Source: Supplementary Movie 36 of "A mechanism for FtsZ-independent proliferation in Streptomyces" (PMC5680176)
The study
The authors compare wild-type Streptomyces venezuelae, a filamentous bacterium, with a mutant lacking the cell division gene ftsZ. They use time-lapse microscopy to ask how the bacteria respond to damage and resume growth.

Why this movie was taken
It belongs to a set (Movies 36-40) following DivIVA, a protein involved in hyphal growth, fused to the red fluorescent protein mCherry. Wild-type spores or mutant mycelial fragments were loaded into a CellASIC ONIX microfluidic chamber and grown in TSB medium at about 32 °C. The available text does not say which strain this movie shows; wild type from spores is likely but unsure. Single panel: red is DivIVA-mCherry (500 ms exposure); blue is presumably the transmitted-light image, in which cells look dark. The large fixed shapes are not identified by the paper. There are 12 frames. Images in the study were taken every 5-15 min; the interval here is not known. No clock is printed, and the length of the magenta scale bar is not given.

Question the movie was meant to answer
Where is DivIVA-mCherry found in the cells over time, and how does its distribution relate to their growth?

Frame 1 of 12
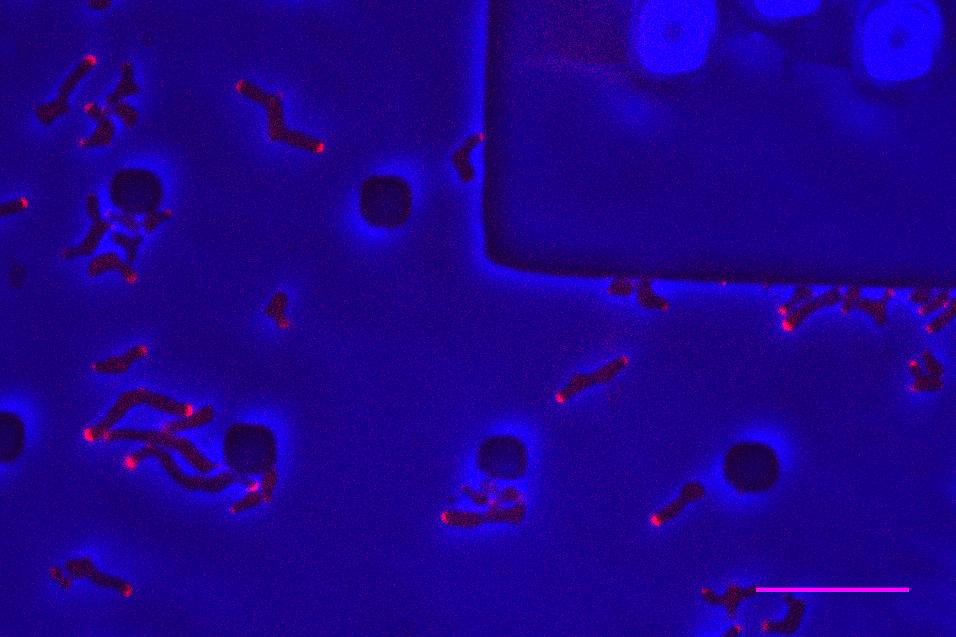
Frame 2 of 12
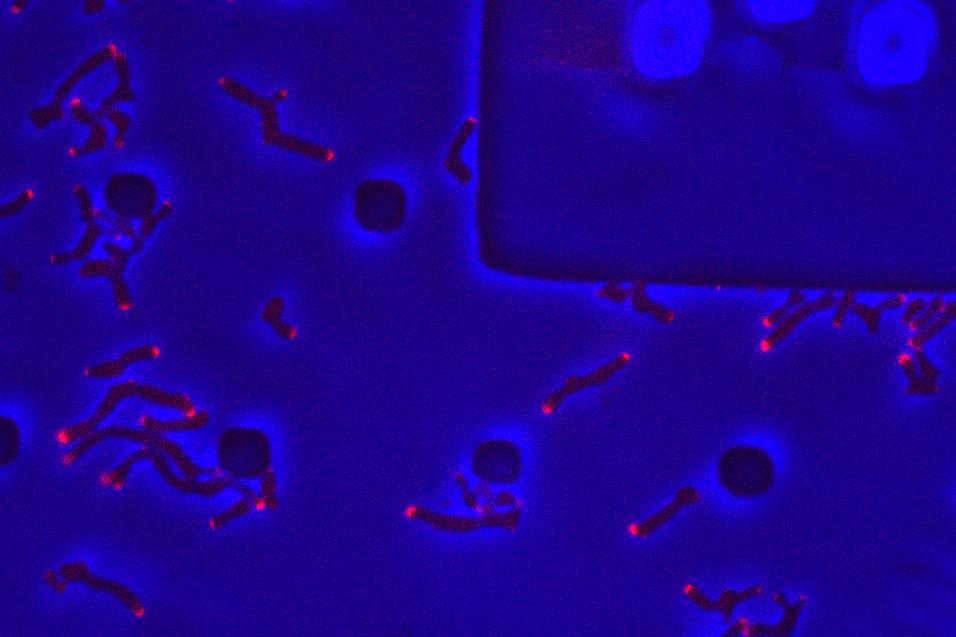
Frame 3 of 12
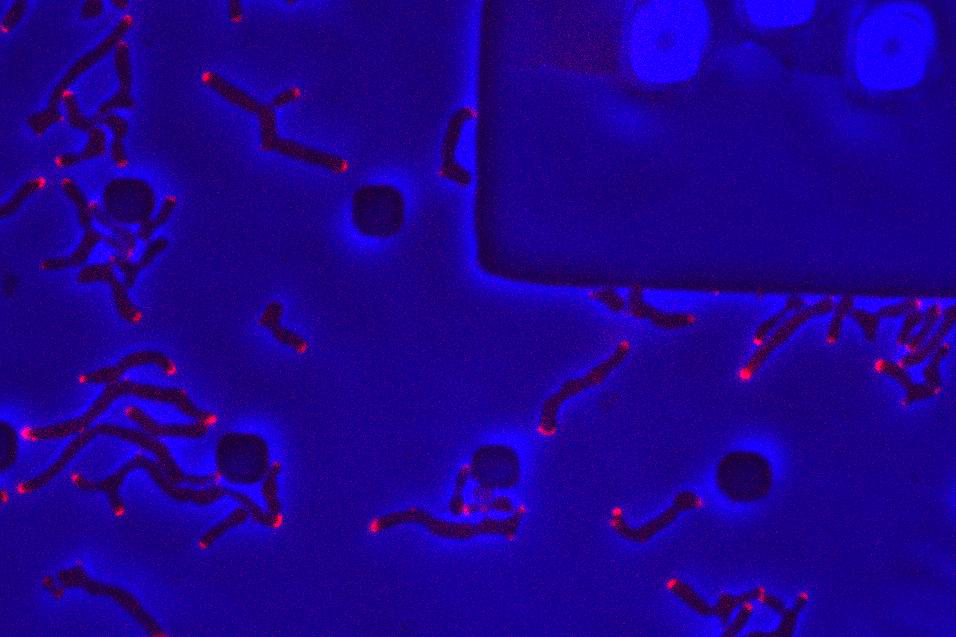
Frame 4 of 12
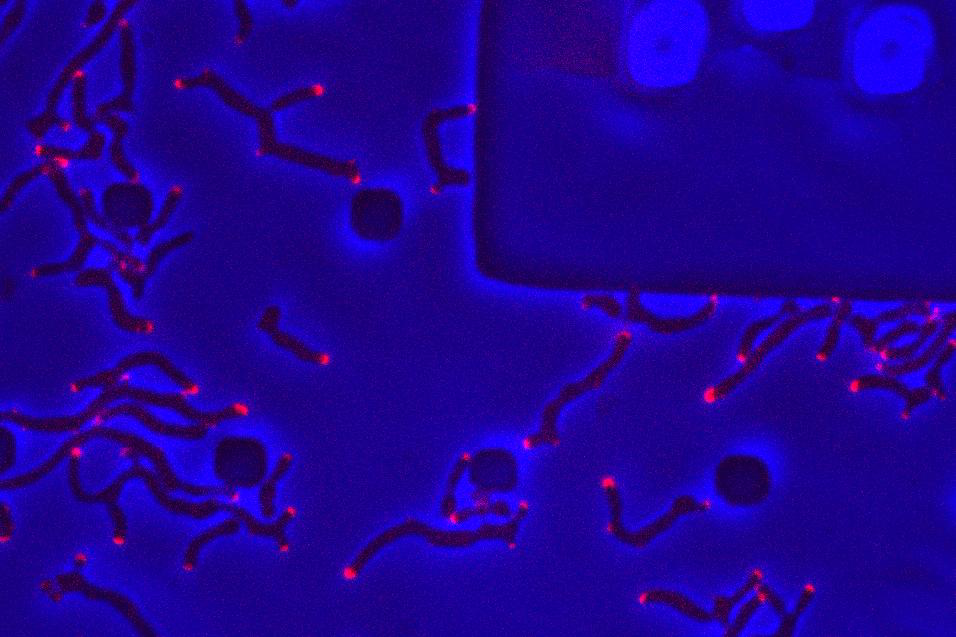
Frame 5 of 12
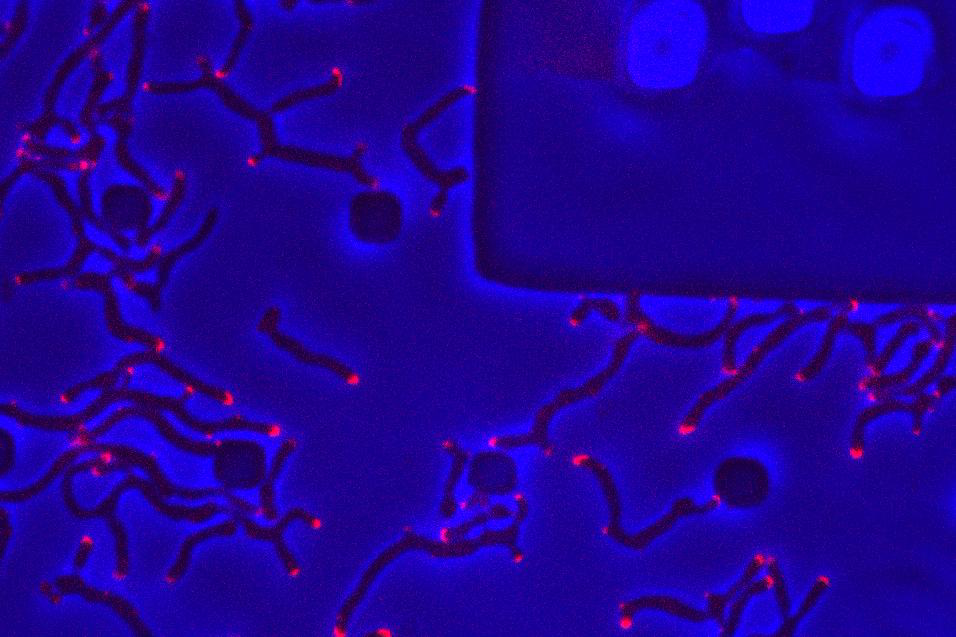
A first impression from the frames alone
A single growth pole speeds up several-fold before the cell opens a second one. Frames: the cell keeps one clearly growing apex through frame 6. Corrected for drift by eye, that apex moves about three times further per frame around frames 6-7 than in frames 1-3. Its advance relative to the cell's own length falls slightly over the same period. The silent old end starts growing in frames 7-8. Inference: early extension may be limited by how much cytoplasm supplies the tip. As the pole nears its maximum rate, surplus precursors or DivIVA may become available for a second pole. Earlier notes recorded that the cell lengthened, but not that its tip accelerated or that this preceded pole addition. This is one cell, measured roughly, and the frame interval may not be constant.

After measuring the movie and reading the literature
Young Streptomyces filament speeds up before branching
One germinating Streptomyces spore extended its first filament about 2.7 times faster within an hour and then opened a second growing end, but speeding-up is common among its neighbours, is already documented for first filaments from spores, and did not have to come before a new growing end in other cells.

What fails comes first. The proposed link, that a second pole opens as the first nears its maximum rate, was tested against neighbours and the mutant movie: 2 cells fit and 4 do not. Cell E, pressed on a wall, shows a new focus by frame 3 with gains of only 7 and 21 px per frame, and later reaches 39. A one-pole mutant fragment in Movie 37 adds its second tip focus after gains of 10.7, 10.1 and 8.0 px, and speeds up only afterwards. Cell H already has three tips in frame 1 and cell D two, and their tracked tips later rise 1.4- to 3.3-fold. The cells that fit are the original cell and C. Supply of cytoplasm or precursors, and DivIVA surplus, were not tested: tip brightness is clipped from frame 4.

The observation itself holds. This wild-type spore germling, imaged every 15 minutes, grows from 29 to 231 px in eight frames after drift is removed. Its gain rises from 13 to 35-40 px per frame, about 0.06 to 0.17 um/min, nearly flat from frame 5. Gain relative to length is roughly steady and then falls. The old end gains a focus in frame 7 and about 27 px of outgrowth by frame 8; a weak lateral focus, 24 px behind the tip, comes one frame earlier and stays in place in frame 7.

Acceleration is common but not universal. Traced elongation rises in 4 of 4 wild-type cells, only slightly in one. Of 12 other hand-linked tips, 7 rise at least 1.9-fold in straight displacement, 2 weakly, 2 not at all, and 1 buckles against the wall and falls. Median displacement rises from 17.5 to 31.6 px per frame, so dependence on length cannot be separated from culture age. In Movie 37 a leading tip rises from 32 to 52 px per frame and levels off.

The source reports average elongation and DivIVA at tips and nascent branches, and prints this field in Fig. 4a, without rate over time. Supplementary captions and Supplementary Fig. 7 add nothing on rates. The acceleration is known: first hyphae of S. lividans spores elongate at an approximately exponentially increasing rate, and a growth model uses exponential extension up to a maximum apical length. The lateral focus resembles tip-focus splitting in S. coelicolor, though the split was not seen here. What remains new is the order of events in one cell, which is of low interest.

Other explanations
(1) A second pole opens because the first nears its maximum rate (first reader): about 0.07 as a rule. For: A (1 cell), and C, whose old-end focus appears in frame 3 after a step of 33 px against a later 35. Against: E shows a new focus by frame 3 with gains of 7 and 21 px, later 39 (wall contact may disturb it); the Movie 37 fragment adds its second tip focus in frame 4 after gains of 10.7, 10.1 and 8.0 px, and speeds up only afterwards (9.6, 13.9, 16.8); H already has three tips in frame 1, which later rise 2.5-, 1.4- and 3.3-fold, and D has two, of which the one tracked rises 2.6-fold. So 2 cells fit and 4 do not. (2) Field-wide recovery, warming or medium adaptation: about 0.3 as a contributor; median displacement rises from 17.5 to 31.6 px per frame over frames 1-5, and I cannot separate age from length. (3) Tip-focus splitting makes the lateral focus: about 0.7, inferred from its fixed position behind the tip and the double tip focus in C frame 3; the split itself was not seen in A and it does not explain the old-end focus. (4) Drift or uneven frames: under 0.05; drift was removed and the stated interval is constant, but no printed clock verifies it.

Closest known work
Nearest: PMC6262040 (opened), S. lividans single spores: the primary hypha shows an approximately exponentially increasing tip elongation rate in the first hours; later branches grow at linear rates at once. It cites Allan and Prosser 1983, Kretschmer 1988, Reichl 1990 and Yang 1992 for similar patterns (not opened). Same: the first tip accelerates. Differs: species, no old-end timing or DivIVA in the passages read. PMC3456926 (opened): model with exponential tip extension until a maximum apical length. PMC3297577 (opened): in S. coelicolor new DivIVA foci split from a tip focus above a minimum size and stay on the lateral wall; close to the lateral focus here; for the first spore focus it proposes another origin. PMC5693915 (opened): one or two germ tubes per spore, DivIVA at tips; no rate rule in the passages read. PMC5680176 is the source. Left as new: only the order of events in one cell.

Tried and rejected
Drift or dropped frames (rejected as the main cause). Acceleration special to one-pole cells (rejected: tips of H and D, which have several, also speed up). Old end as the first extra DivIVA site (rejected). Straight tip displacement for E (it falls to 0.17 of its first value because the cell buckles; traced length rises instead). Tip brightness plateau (unusable, clipped). Cell B as evidence on pole opening: tip traced only to frame 3 before leaving the field, so its silent bulged end decides little.

